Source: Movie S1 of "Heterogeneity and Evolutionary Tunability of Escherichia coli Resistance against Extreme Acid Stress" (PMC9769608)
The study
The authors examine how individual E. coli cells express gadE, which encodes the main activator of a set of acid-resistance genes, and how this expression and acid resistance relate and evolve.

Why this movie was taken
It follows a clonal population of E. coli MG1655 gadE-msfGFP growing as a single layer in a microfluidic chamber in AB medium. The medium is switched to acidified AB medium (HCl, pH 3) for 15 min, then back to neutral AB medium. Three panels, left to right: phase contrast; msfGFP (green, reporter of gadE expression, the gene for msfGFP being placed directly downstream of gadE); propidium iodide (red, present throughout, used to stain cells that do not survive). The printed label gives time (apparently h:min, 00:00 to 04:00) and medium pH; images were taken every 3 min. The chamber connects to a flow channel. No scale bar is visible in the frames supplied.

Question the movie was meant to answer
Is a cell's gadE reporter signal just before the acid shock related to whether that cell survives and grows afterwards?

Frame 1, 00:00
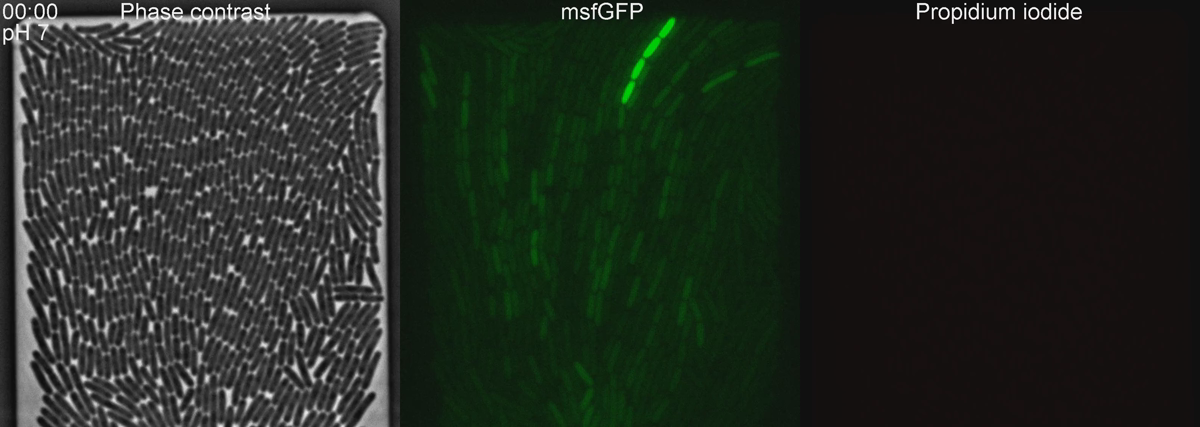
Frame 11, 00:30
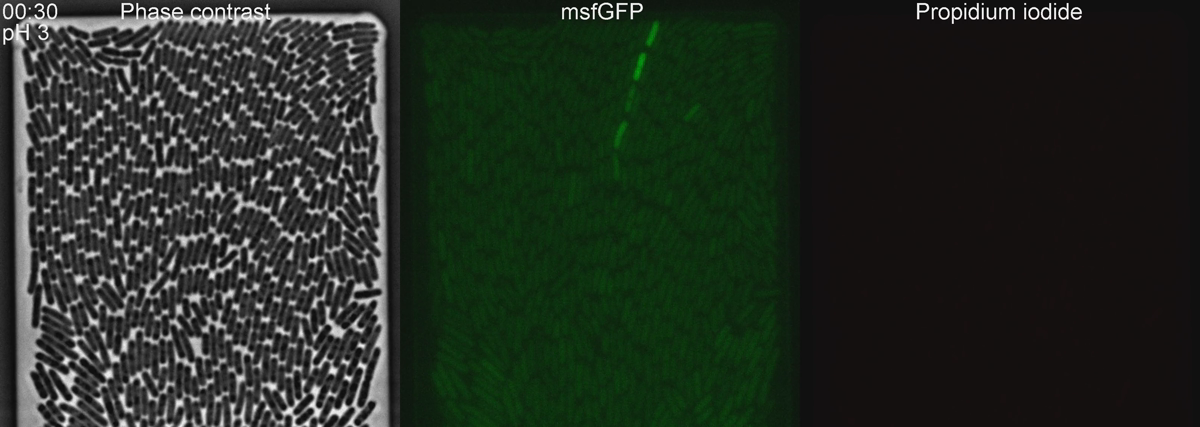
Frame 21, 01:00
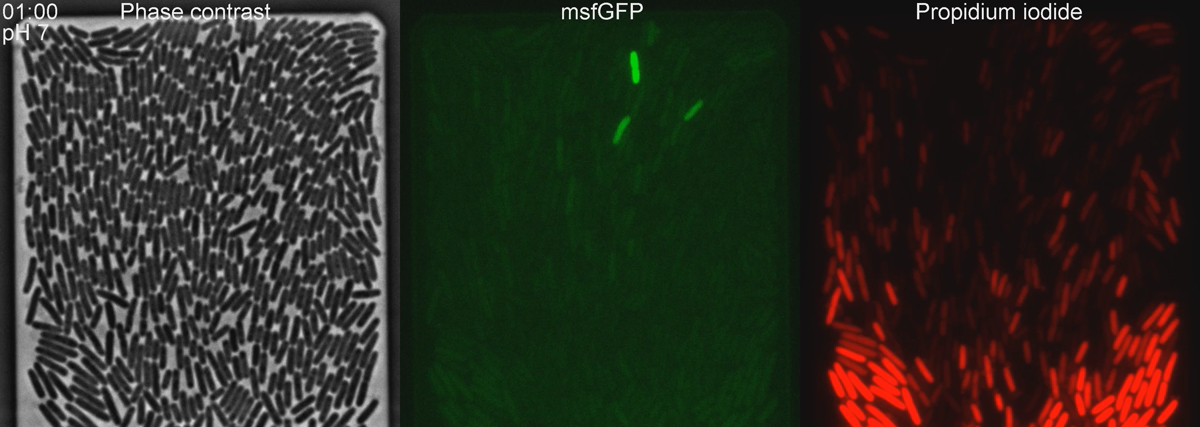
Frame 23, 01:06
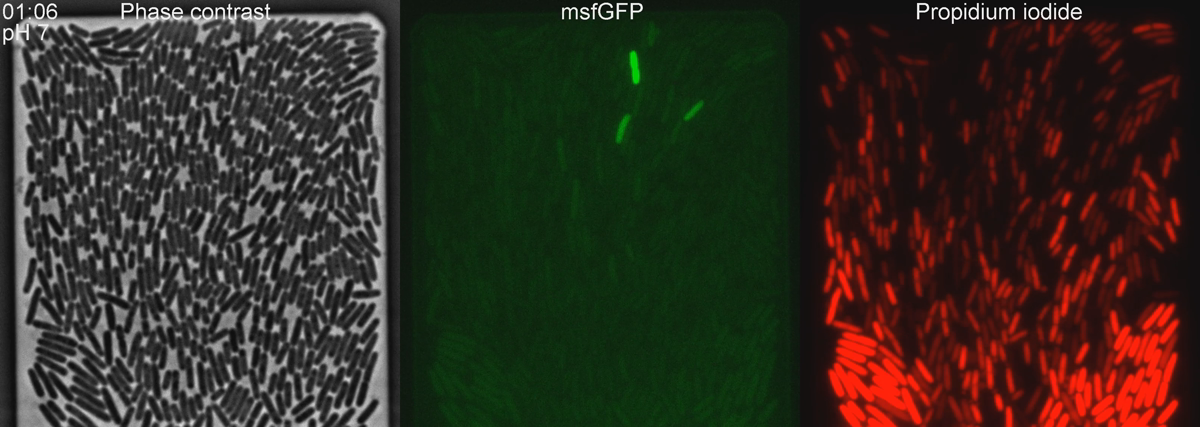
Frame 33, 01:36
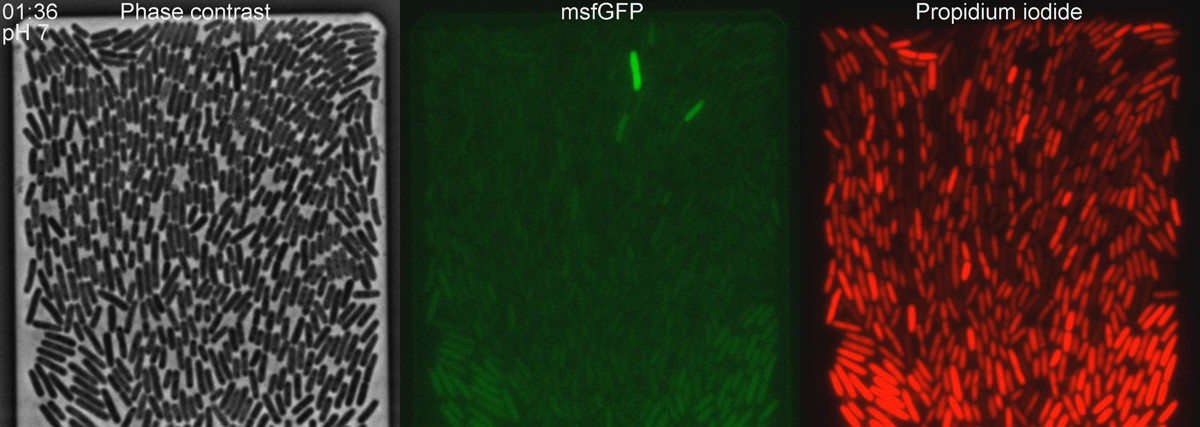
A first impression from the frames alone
MsfGFP retained during acid differs sharply between high expressers and may predict fate better than the pre-acid level. Seen: bright-file members are similarly bright before acid (possibly display-limited), but at 00:33-00:39 one member stays clearly brightest, and this position in the file matches the cell that rebounds most at 00:54 and founds the first lineage. Other members fade and do not return. Known: superfolder GFP is dimmed by low pH. Inference: residual msfGFP may act as an accidental internal-pH readout, so holding pH within the first minutes could separate cells with similar gadE expression. Prediction is not perfect: one rebounding file-mate later failed, and another member visible in acid did not rebound.

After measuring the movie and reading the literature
Two regrowing cells stayed greener in acid
In one chamber, the two of eight followed bacteria that later grew kept the largest share of their green reporter signal late in an acid shock, and one of them had started about three times dimmer than neighbours that died, but two growing cells are too few to prove a rule.

The paper asks whether gadE expression before acid decides who lives. Fig 3B says yes on average, yet only 8 of 26 of the brightest cells survive. The first reader noticed that bright file-mates dim very differently in acid.

That is real. In a file of bright sisters, B stays brightest, returns to its clipped level at 00:54 and founds the outlined lineage. C, dividing just before the shock, nears background by 00:33-00:36; D falls to about 9%; A falls to about 14%, then abruptly to noise. A and B are clipped beforehand, so their ratios are overstated, though flank fits place them close together. The intermediate pair is not clipped: I and I2 start at 47 and 35; I keeps about 40% and later elongates with little PI, I2 keeps under 10% and stains.

At frames 17 and 18 the two growers have the highest retention of eight ROIs, in 100% of jittered draws, and in an automated survey they rank first and second of 48 moderately bright segments. Starting brightness sorts the eight poorly, because dim I outlived brighter C and D.

Several measurements cut against this. Two growers give p = 1/28 at best. At frame 16 dead E passes B. One dead dim cell in the survey retains about as much as B once clipping is corrected, and B's lower fragment ranks twelfth. D regained 58% and died. I grows, but I could not show that it divides, which the paper requires of a survivor.

Two parts of the interpretation fail or narrow. Retention at the first acid frame does not separate growers from dead A, D and E; the split is usable from about 6 min later and, apart from frame 16, to the end. And dimming is not just internal pH: C, I2 and mostly A do not re-brighten on neutralisation, even once PI shows C and A open to the medium. I infer lasting loss of GFP in addition to reversible protonation; neither was measured. The signal may thus detect dying as much as predict it. The pH label also returns to 7 five frames before cells visibly recover.

The source reports protonation dimming and shows B in Fig 3A; no passage read relates signal in acid to fate. The nearest other opened paper links single-cell pH to fate under ampicillin. This is a new case of a known kind, from one chamber. Deciding test: add late retained fraction to the authors' regression on raw, unsaturated data, with a pH sensor and an acid-tolerant reference protein.

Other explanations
1) Clipping: B was simply far brighter at the start. For: A and B are clipped, B's amplitude is model-dependent (160-209). Against: fits put A and B close, while B keeps 1.7x A at frame 12 and about 6x at frame 18; unclipped I and I2 diverge too. About 10% as full explanation.

2) GFP loss marks membrane or cytoplasmic failure, so the signal detects death instead of predicting it. For: A loses GFP and phase darkness in one step just before PI; C does not recover. Against: C loses GFP at frames 10-12, well before PI appears (frame 19-21); B, D and I recover. About 35% as main cause; may operate together with protonation. Only 1 of 6 non-growing ROIs (A) shows a clear single step; the others fade gradually.

3) Hidden differences in current gadE activity: stable, inherited GFP lags behind, so retention stands in for real protection. For: AFI functions consume protons (known). Against: nothing here measures it. About 25% as driver; compatible with the main explanation.

4) Cell-cycle state: C was dividing at the shock and dimmed quickly. One case; cannot tell.

5) Chance, given two growers: about 25%.

6) Position, drift or focus: immediate neighbours (I/I2, B/C) diverge; acid-frame drift is 0.5 px or less. Under 5%.

These shares overlap because several can hold at once.

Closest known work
Nearest opened: PMC9769608 (source). Same cells, dimming attributed to protonation, survival against pre-acid level. Left as new: cell-to-cell difference in retained fraction and its match to regrowth (2 growers, 8 ROIs).

PMC8406257 (Goode 2021, opened in passages): single-cell pHluorin/mCherry in a microfluidic device linked to later fate of E. coli; same type of test, but ampicillin, calibrated pH, and persisters had lower pH beforehand.

PMC7302705 (Rhee 2020, opened in passages): one-colour GFP or YFP can report internal pH independent of expression after scaling; no survival, calibrated down to pH 5 only.

PMC8989999 (opened in passages): heterogeneous Gad, Adi and Cad systems; cites Mitosch 2017 (noisy gadBC activation predicts single-cell acid survival) and Martinez 2012 (single-cell pH response to acid). Neither of these two was opened.

PMC5686162 and PMC7349538: search abstracts only.

Ten searches showed no paper using the reporter signal retained in acid to predict fate; they cover openly licensed titles and abstracts only.

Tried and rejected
GFP-based optical flow between frames 9 and 10 gave inconsistent vectors along the file; phase-based flow was used for the survey and still mis-splits A and B. Early retention (frame 10) rejected as a reliable predictor. An all-or-none collapse was dropped: only A shows a clear single step. Population-wide correlation (late acid against rebound, Spearman 0.66) not used: most cells sit at noise and share background. Phase graininess as a separate predictor unconvincing (C and D similar; A dark until frame 17). The transverse fit failed for C1 and C2 at frame 19 with free width (no signal).

